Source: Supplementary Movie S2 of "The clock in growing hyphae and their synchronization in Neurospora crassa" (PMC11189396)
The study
The authors grow hyphae of this filamentous fungus from an agar plug into long, narrow serpentine channels (about 16 µm wide, meant to hold only a few hyphae) supplied with 0.1% glucose medium. They study the circadian clock in the hyphae, and measure nuclear movement to inform a model of a growing hypha.

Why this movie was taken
It records nuclei at the entrance of a serpentine channel, after the hyphal tips had been elongating for 3 days; a companion movie records the hyphal tip. The strain (N2218-3 in the methods, N2281-3 in the movie description) carries histone H1 fused to GFP, so green spots are nuclei. Cell walls and septa are not labelled. Single panel: one channel folding back and forth across the field. The direction of the tip is not marked. One frame every 3 s for about 3 min; printed clock 0 to 198 s. Scale bar 100 µm.

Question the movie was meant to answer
How, if at all, do nuclei move in this part of the hyphae, in which directions, and does this differ from place to place along the channel?

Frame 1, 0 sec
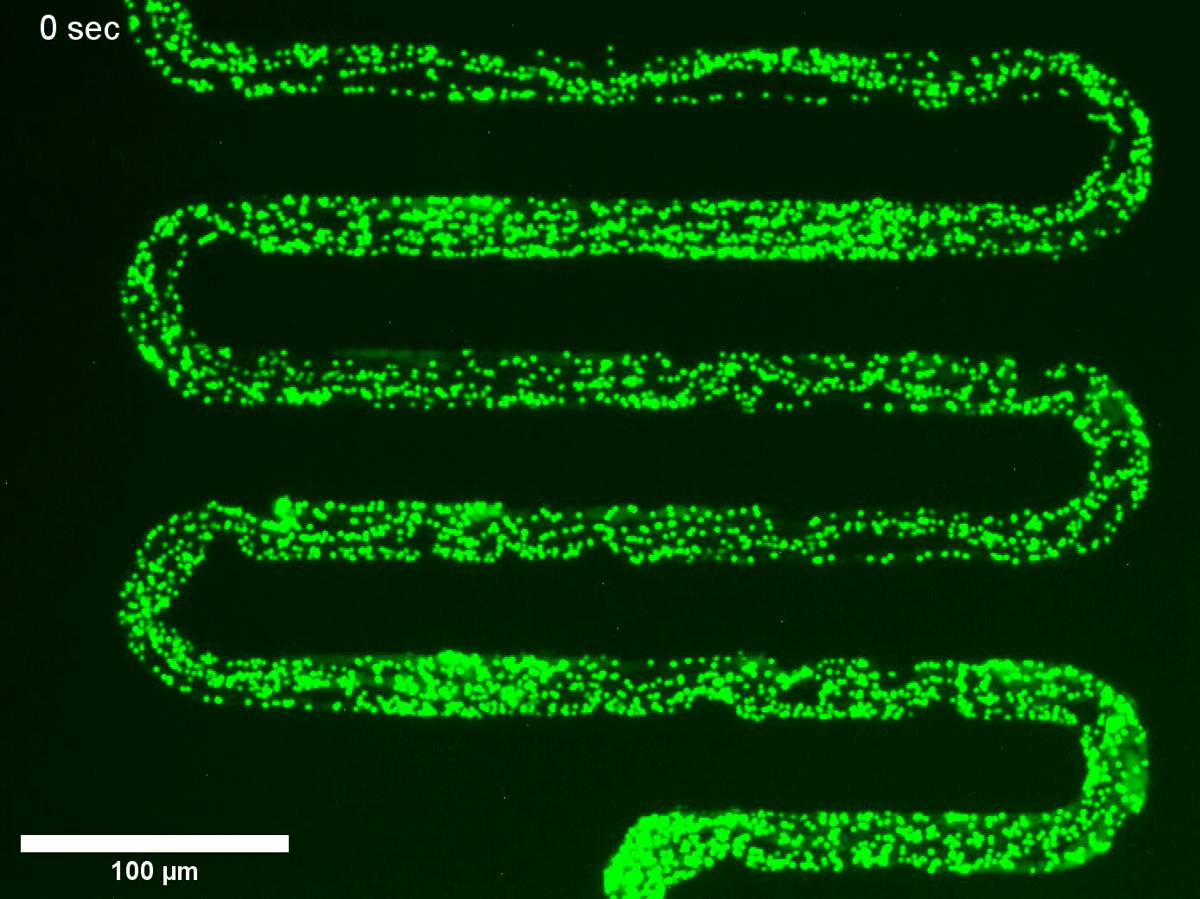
The channel holds a few hyphae of *Neurospora*, each a tube of shared cytoplasm containing many nuclei. In this fungus, septa divide the tubes into compartments, but their central pores usually let cytoplasm and nuclei through. Other work shows that pressure differences drive bulk flow, often toward growing tips and sometimes reversing, while microtubule motors also position nuclei. Such transport supplies the tip and mixes nuclei, along with the clock components they encode, so the experiment asks whether nuclei still travel in this older region, three days behind the advancing tips.

Histone H1-GFP shows that these hyphae remain richly populated with nuclei along every run, with no long emptied stretch. Their distribution is uneven: nuclei pack tightly at the lower channel end and in parts of the straight runs, but thin into files along the top run. The nucleus-poor lanes between files are probably large vacuoles or boundaries between neighbouring hyphae. On the third run, nuclei stop at an abrupt transverse edge before a gap, perhaps at a septum. Some nuclei in the upper bend look elongated along the hypha, which could mean squeezing, stretching by flow or movement during the exposure. Crowding could reflect blocked flow or simply overlapping hyphae; one frame cannot reveal motion or direction.

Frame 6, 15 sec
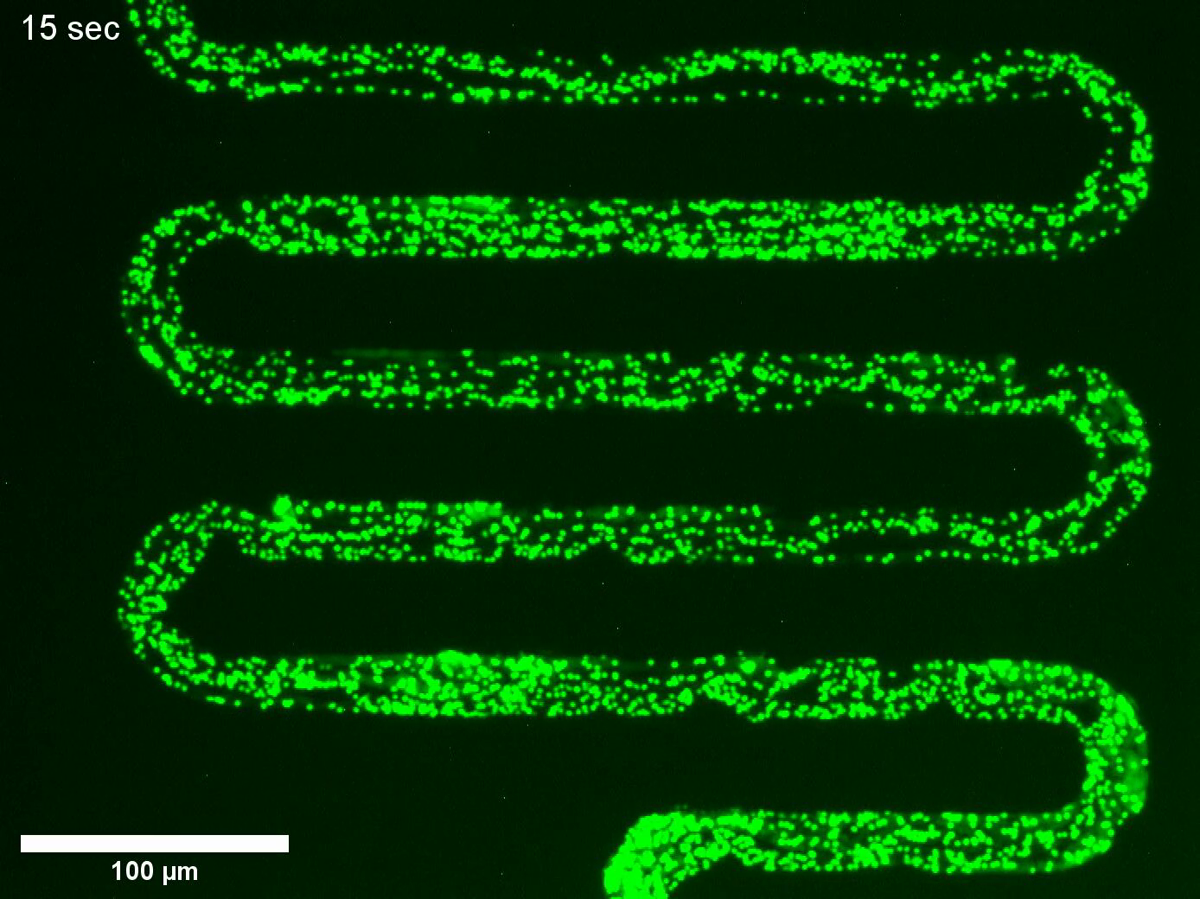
The hyphae are shifting and reshuffling nuclei locally, without any common bulk flow along the channel. Neighbouring nuclei sit about 3 µm apart and usually move well under 1 µm between frames, so most can be followed. Over 15 s the typical nucleus ends 0.6-1.0 µm from where it began, some one way and some the other, and the average shift along any run stays within about 0.2 µm. The packed lower end, the two clumps along the fourth run and the sparse top-run files stay where they were.

Motors pulling nuclei individually, or random stirring of the cytoplasm, could produce this mixing; a stream would have given the nuclei of a lane a shared displacement. The clumps may be trapped at a constriction or septum, or lie in a stationary side compartment.

The elongated profiles in the upper bend have rounded or moved away, so they were not a fixed shape. On the third run the upper nuclei rearrange but still end at the same place, and none enters the gap beyond, so a septum or hyphal end remains possible.

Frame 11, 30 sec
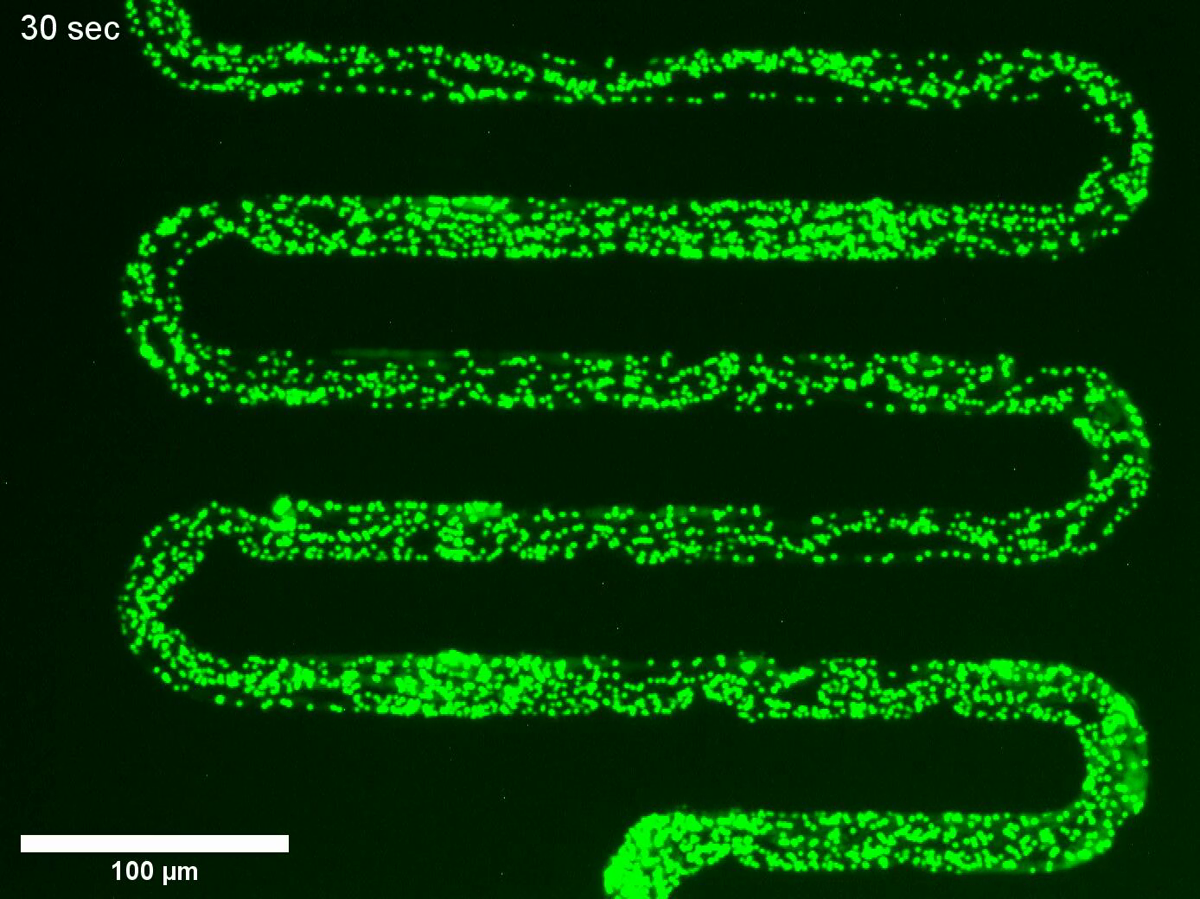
The hyphae keep redistributing nuclei over short distances, while the larger crowded regions hardly move. The clearest change is in the first right-hand bend: nuclei in a thin lane along the inner wall draw apart, leaving a space of roughly 10 µm, and others bunch where the bend joins the second run. Nuclei near that junction shift by only about 0.3 µm on average over 15 s, no more than their scatter, so they are bunching locally rather than streaming around the bend.

Just beyond, the dense patch in the second run keeps its edge within a few micrometres. If one stream were carrying everything, the edge would have travelled too. Rapid bulk flow, which can reach tens of micrometres per second in other *Neurospora* hyphae (PMC2694278), is therefore not moving this patch.

In the third run, the upper nuclei still end at the same place while lower nuclei continue past. Any barrier there probably spans only one hypha; a vacuole or a boundary between neighbours remains possible. Its persistence supports a septum or hyphal end.

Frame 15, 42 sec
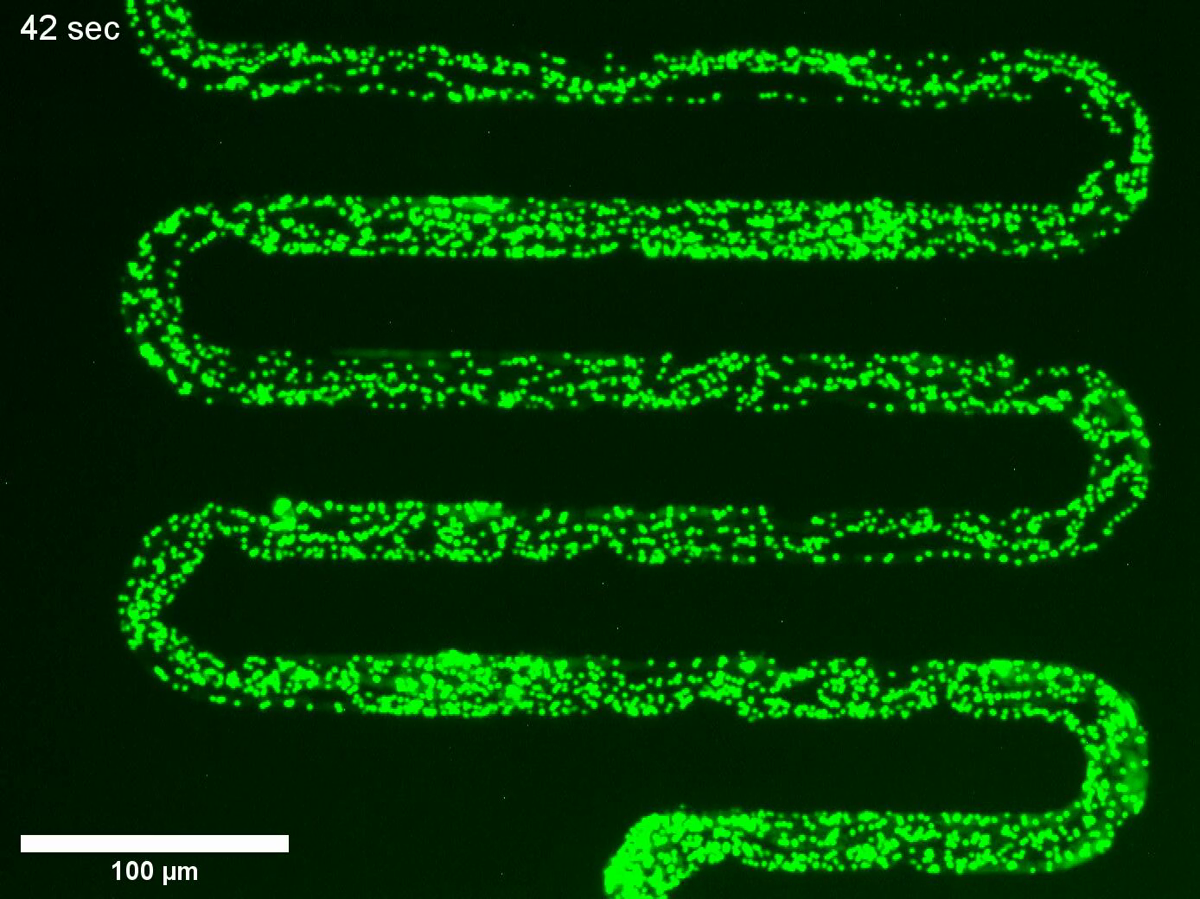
One hypha draws its nuclei apart while material beside it stays put. Along the lower wall of the second run, a small nucleus-free notch widens: nuclei on its side facing the first right-hand bend back away by roughly 3-6 µm, while those on its other side hold within about 1 µm. Because the notch grows from one edge instead of travelling, and nuclei along this lane show no average displacement, streaming is not carrying it. Independent motor pulls, random wandering, or a small vacuole pushing into the space could open it. The dense patch above hardly moves and probably belongs to another hypha.

In the third run, several lower-wall nuclei remain in place while those in a nearby oblique band spread into looser files, suggesting local rearrangement without net transport. At the first bend, the inner-wall cluster also loosens, as expected if the bunching there was only brief. Nuclear mobility thus differs between neighbouring lanes, and no lane shows a consistent direction.

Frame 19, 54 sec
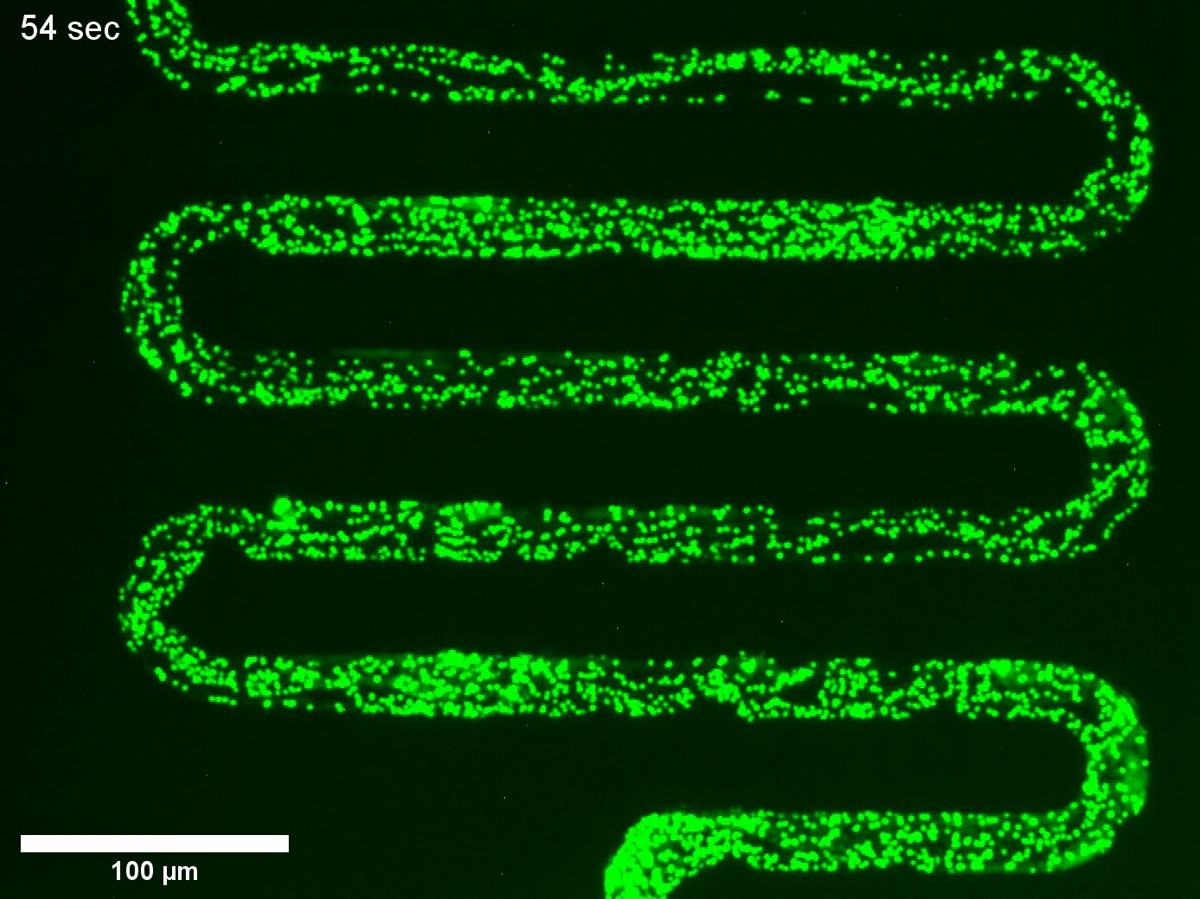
The hyphae are still exchanging nuclei locally, but one site in the fourth run looks like a barrier. In the hypha along the lower wall, a narrow break beside the second bright clump has been open almost continuously since the start, with nuclei stopping on both sides. Nuclei now also clear from the same position in the lanes above, so an empty band about 4-6 µm wide crosses most of the channel. Its borders stay within a couple of micrometres while nuclei on the clump side keep to rows, some looking drawn out lengthwise. A gap that stays in place argues against streaming past this point.

A septum would explain the lasting break in the lower hypha. The clearing above it may have another cause, such as nuclei wandering back from the ends of other hyphae. The rows suggest several narrow hyphae side by side, though elongated vacuoles or microtubules could also arrange nuclei this way.

Farther back, a lower-wall cluster near the start of the third run loosens along the wall, while the bright clumps stay fixed. The second-run notch remains open with its edges nearly where they were 12 s ago. None of these shows a channel-wide direction.

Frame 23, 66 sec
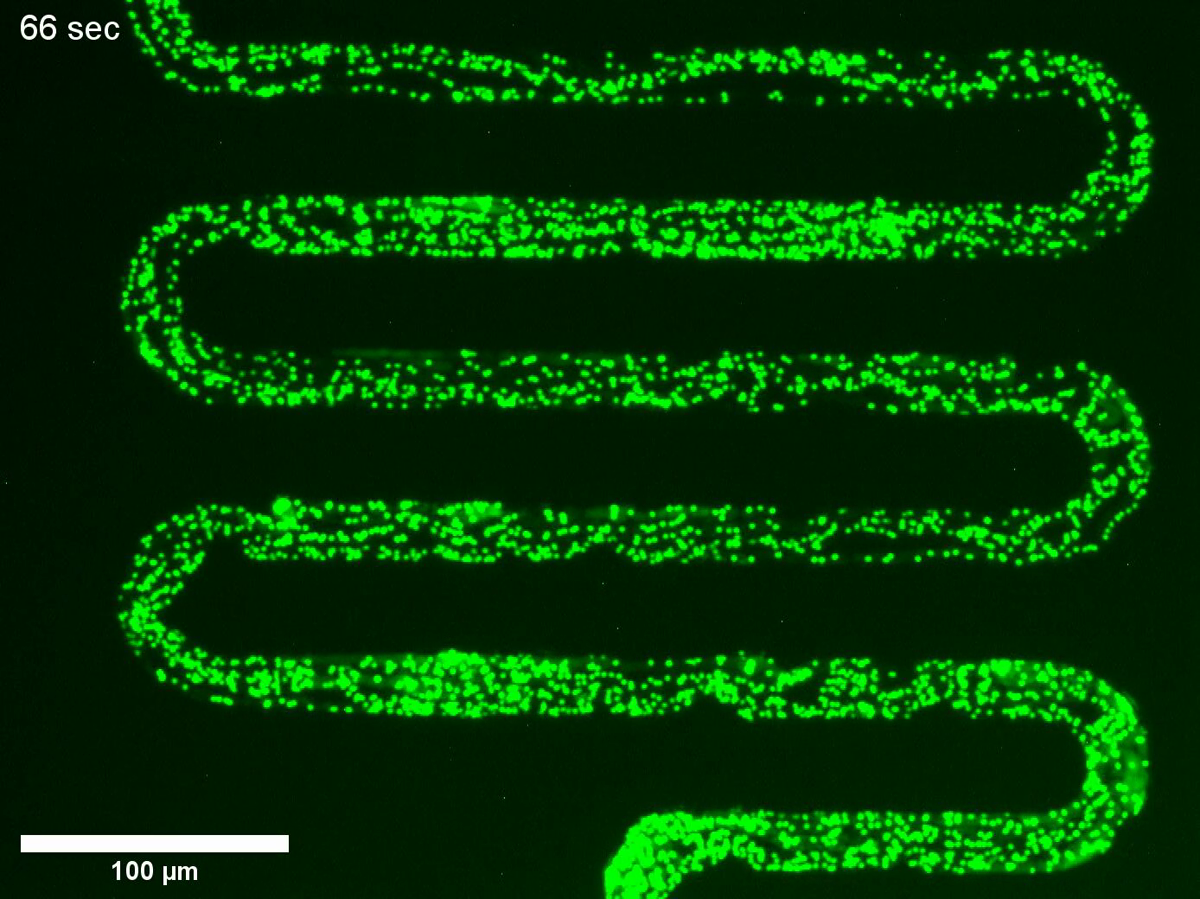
The hyphae only partly refill the empty band in the fourth run. Nuclei in the middle lanes move back toward it within a few seconds, so their clearing was a passing rearrangement. In the hypha along the lower wall the break is still open at 66 s, with nuclei gathered on both sides, and the upper lane is also still empty there. A septum or a pair of hyphal ends therefore remains likely in the lower lane, while nuclei in the others simply wander to and from the site. The clumps themselves barely move, so they are probably held in a stalled pocket or another layer.

In the second left-hand bend, nuclei also fall into curved files with a clearer lane between them. These are probably narrow hyphae lying side by side around the bend, although elongated vacuoles or microtubule tracks could give the same arrangement.

Some nuclei remain still: a small lower-wall group early in the third run keeps its place throughout. In the second run the nucleus-free notch stays open and does not travel. Motion remains local, without a shared channel-wide direction.

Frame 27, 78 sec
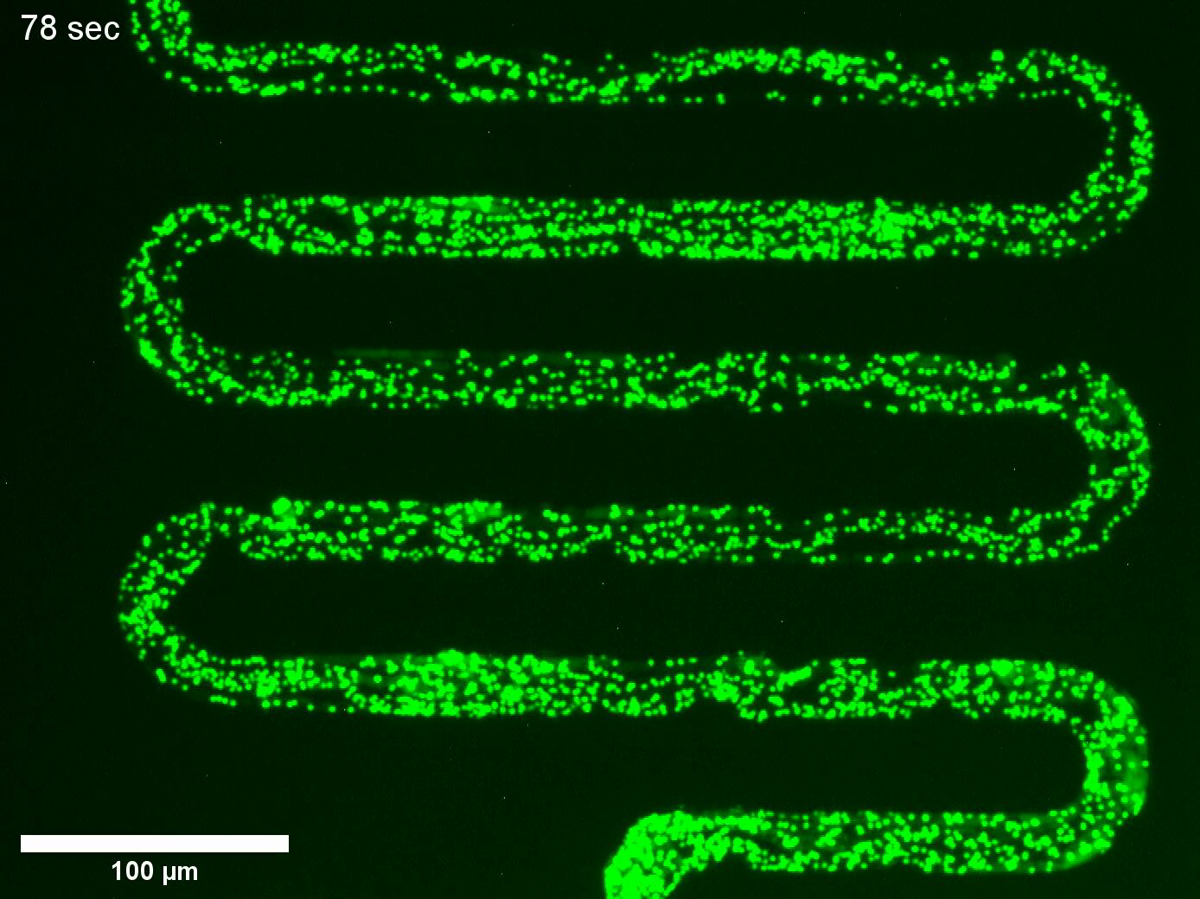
The hyphae keep rearranging nuclei locally, with no net stream along the channel. In the fourth run, nuclei between the two bright clumps change spacing every few seconds, while both clumps hold position. The lower group of nuclei also keeps a blunt end beside the second left-hand bend, with a nearly empty wedge beyond it and a few nuclei bridging the gap along the upper wall. This boundary lasts throughout the 12 s. It could be a hyphal end, a septum or a large vacuole, and without a wall label these cannot be separated.

In the second run, the notch stays open with its edges within about 2 µm, as it has since 42 s. Nuclei along all runs shift by a typical 0.6-1.0 µm over these 12 s, but their average displacement along each run is only about 0.1 µm or less. Jostling around fixed landmarks fits independent motor pulls or random stirring of the cytoplasm better than sustained transport.

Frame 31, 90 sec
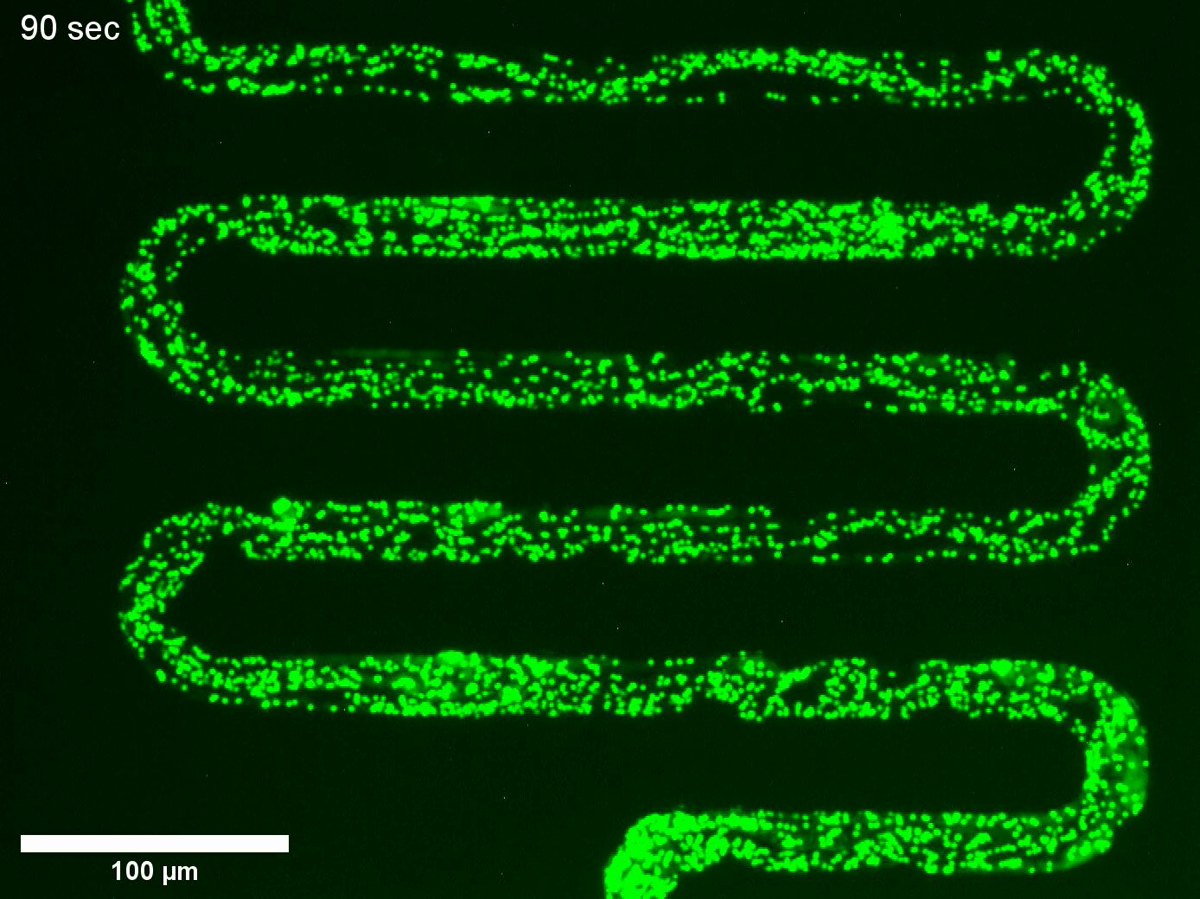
The hyphae keep rearranging nuclei, and the change is easiest to see in the second right-hand bend. Nuclei there typically shift by just under 1 µm in 12 s, only slightly more than those in the neighbouring third run. In the upper bend, nuclei settle into a ring around a hazy, nucleus-poor centre, and lower down they draw into oblique files leading into the fourth run, leaving the inner wall sparser. A large vacuole displacing nuclei to its margin would explain the ring, its haze coming from out-of-focus nuclei or perhaps GFP inside the vacuole. A flow eddy is possible, but nuclei show no circulation.

In the third run, a wide central hypha is as mobile as the bend, yet the upper nuclei keep their end point and a few isolated lower-wall nuclei hardly move. Those are probably anchored, in stagnant cytoplasm, or in a separate thin hypha. In the fifth run, a short oblique streak of nuclei gives way to an empty slot, again a local opening. The dense second-run edge stays fixed, while its notch narrows as nuclei wander in from both sides, which is redistribution rather than drift.

